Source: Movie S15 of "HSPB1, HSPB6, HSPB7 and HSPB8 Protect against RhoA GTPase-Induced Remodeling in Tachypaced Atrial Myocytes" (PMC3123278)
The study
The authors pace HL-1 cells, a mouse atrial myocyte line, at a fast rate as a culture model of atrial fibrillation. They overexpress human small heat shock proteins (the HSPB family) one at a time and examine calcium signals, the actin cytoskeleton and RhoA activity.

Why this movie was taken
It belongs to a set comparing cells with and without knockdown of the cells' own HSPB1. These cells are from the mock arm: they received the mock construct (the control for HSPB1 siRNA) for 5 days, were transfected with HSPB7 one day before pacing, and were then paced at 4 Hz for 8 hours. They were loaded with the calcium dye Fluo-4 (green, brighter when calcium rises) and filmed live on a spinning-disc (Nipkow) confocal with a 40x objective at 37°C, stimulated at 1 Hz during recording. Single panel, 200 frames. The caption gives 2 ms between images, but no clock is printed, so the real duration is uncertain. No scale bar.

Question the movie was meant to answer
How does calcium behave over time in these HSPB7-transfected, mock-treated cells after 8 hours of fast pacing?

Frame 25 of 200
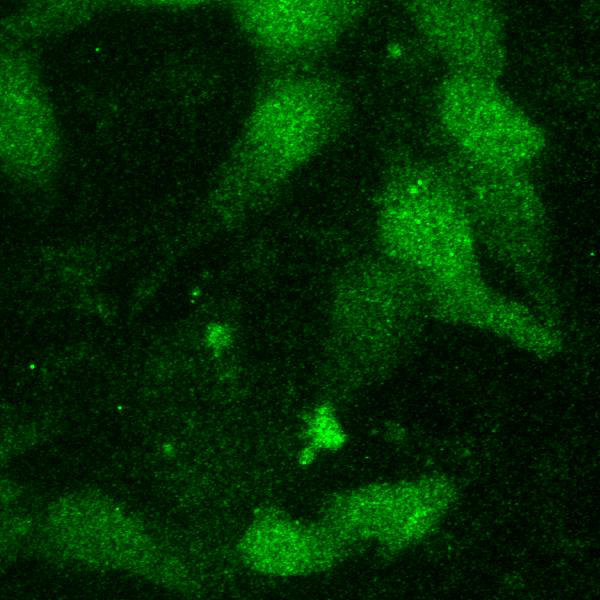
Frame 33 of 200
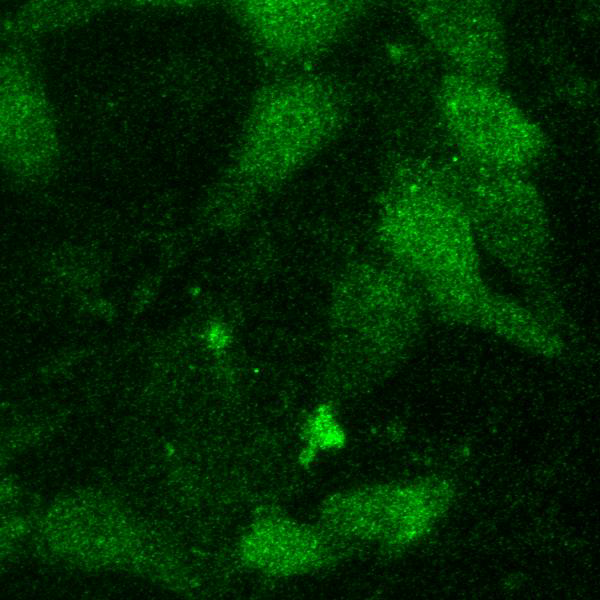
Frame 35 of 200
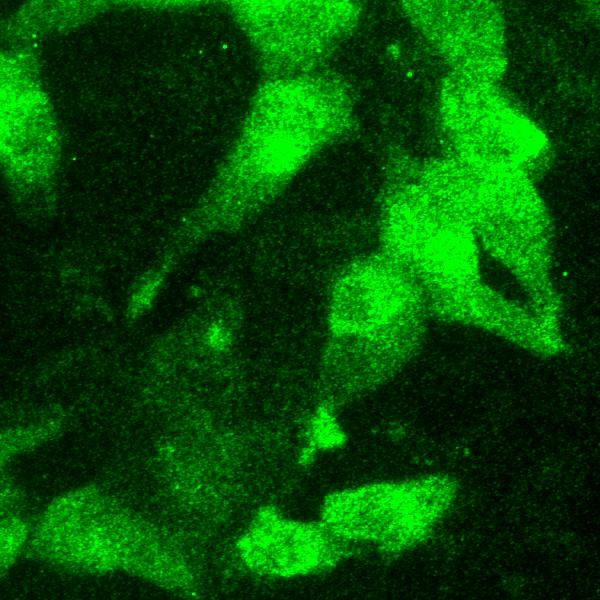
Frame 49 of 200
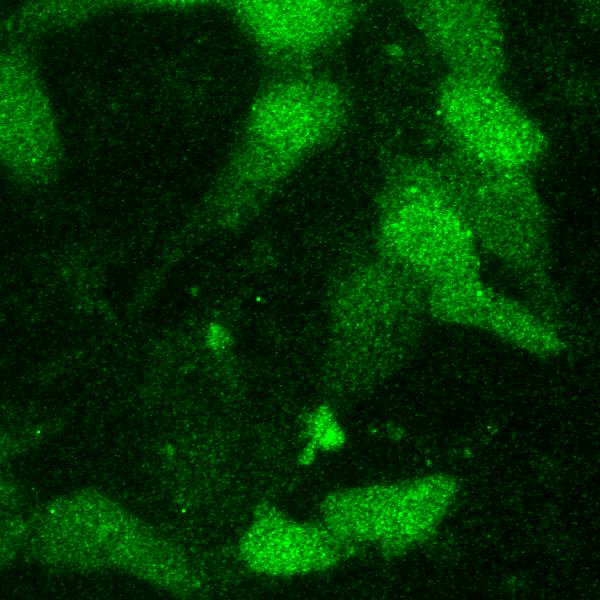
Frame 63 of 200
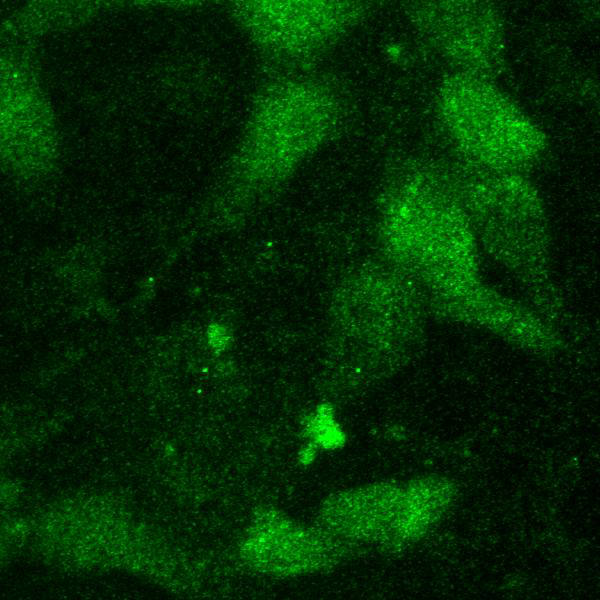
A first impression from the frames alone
Rounded, nucleus-like areas fill and empty late beside compact zones that lead release. Seen: compact zones dimmer than the rounded areas at rest become brightest early (frames 35, 95, 155, 185). The rounded areas stand out later as these zones fade (frames 49, 109, 165, 198). Known: nuclear calcium lags cytosol in ventricular myocytes. Inference: the compact zones are reticulum-rich juxtanuclear cytosol and the rounded areas are nuclei. The nucleus would then see a longer signal on each beat, which could matter for gene regulation during fast pacing.

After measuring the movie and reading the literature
Calcium lingers in nucleus-like ovals each heartbeat
In beating cultured atrial cells, calcium empties later from nucleus-like ovals than from the cell body around them (8 of 8 measured regions here and 13 of 13 in a never-fast-paced control), which looks like the already known lag of nuclear calcium.

What cannot be tested comes first: these movies carry no nuclear or reticulum marker, so the identity of the ovals and compact zones is inference.

Calcium does not rise and fall evenly inside these HL-1 cells. After removing a whole-field flicker of about 6% with a 4-frame period, also present in static debris, averaged beats show ovals that are dark early in the beat and bright late. With regions defined on alternate beats and measured on the others, 8 of 8 in the main movie lose half their signal later than their surround, by a median of 2.6 frames; 7 of 8 exceed random discs. Beats are 30 frames apart, so the lag is near 90 ms if pacing was 1 Hz. Seven of seven hand-placed ovals agree.

Late filling is weaker. Half-rise is later in 8 of 8, but only 4 of 8 exceed random discs.

The lag does not need fast pacing. In unclipped S1, paced at 1 Hz throughout, 13 of 13 ovals empty late, by a median of 5.05 frames. S16 gives 6 of 6 for decay, yet only 1 of 6 for peak time. S9 gives 4 of 4; S2, with low signal, 1 of 2.

The compact zones fare worse. In the spindle and central cells they lead other cytosol by about 20 ms, under one frame, with over 90% of their pixels clipped. Cytosol next to the ovals is earlier than cytosol farther away in only 2 of 8 regions here, 3 of 13 in S1 and 1 of 4 in S9. A general release zone beside the nucleus is therefore not supported. The zones are clearly dimmer at rest in 1 of 3 cells and brighter in another, and the pear-shaped cell seems to be two overlapping cells.

The best explanation is that the ovals are nuclei. Early signal is low inside and nearly flat outside in S1, although the edge is blurred. Clipping would work against the decay difference. Dye behaviour in nuclei may enlarge it.

The source paper plots whole-cell amplitude in Figures 1, 3, 6 and S1 and shows no subcellular calcium. The phenomenon is established: nearest is PMC4405540, with Fluo-4 at 1 Hz in neonatal ventricular cells, and PMC3944219 describes it for atrial cells. What remains new is only the cell line. Mechanism, gene regulation and any effect of fast pacing on lag size are untested, so interest is low.

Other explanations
Slow calcium arrival or removal in thick cell centres without a nuclear barrier (about 6%): for, the averaged edge is blurred; against, early dF is flat outside the ovals instead of rising outward, and decay lag is confined to the ovals.

Clipping or display scaling (about 2% for the ovals): clipping is heavy in the main movie, but truncating a cytosolic peak lengthens its half-decay, against the finding, and S1 does not clip while its lag is larger. It is a real contributor to the apparent lead of the compact zones.

Overlapping cells (about 4% as the general cause): probable in the cap/pear pair and possible at irregular patches; it does not explain ovals in isolated S1 cells.

Flicker (about 1%): whole-field, multiplicative, divided out.

Different dye behaviour in the nucleus (contributes, cannot be excluded as part of the decay difference): PMC6373492 notes this but says slower nuclear decay persists after calibration.

Effect of tachypacing, HSPB7 or HSPB1 level: not needed, as 13 of 13 ovals in the 1 Hz control show the lag. One field per condition, so effect on its size was not tested.

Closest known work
Nearest: PMC4405540 (opened). Neonatal mouse ventricular myocytes, Fluo-4, 1 Hz: nuclear time to peak and half-decline significantly later than cytoplasm (n=19), attributed to entry from the cytosol. Same dye, rate and signature; different cell type.
PMC3944219 (opened): review; in atrial myocytes nuclear transients are further delayed because release travels inward. Same phenomenon in atrial cells, not HL-1.
PMC6373492 (opened): rat ventricle, Fluo-4, 1 Hz; delayed, slower-decaying nuclear transient, set by diffusion through pores and limited by perinuclear SERCA.
PMC10705675 (opened): separate cytosolic and nuclear transients in rat atrial and ventricular myocytes; focus is store-operated entry.
PMC3596315 (opened): field-stimulated HL-1 with Fluo-4; no match for nuclear terms.
Left as new: only that the same lag is visible in HL-1 cells, including tachypaced ones. No HL-1 report turned up in eight searches.

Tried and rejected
Raw frame-to-frame timing: rejected, the 4-frame flicker makes false peaks. Time-to-peak maps: noisy and quantised; in S16 time to peak showed no delay (1 of 6). A general early ring beside the ovals: tested, not found. A clean step edge: supported by one spindle profile but the averaged profiles are blurred, so the claim was dropped. S2: too low in amplitude (1 of 2). Segmentation missed obvious spindle and top ovals, so hand-placed ROIs were added. Lag size between conditions was not compared: one field each.

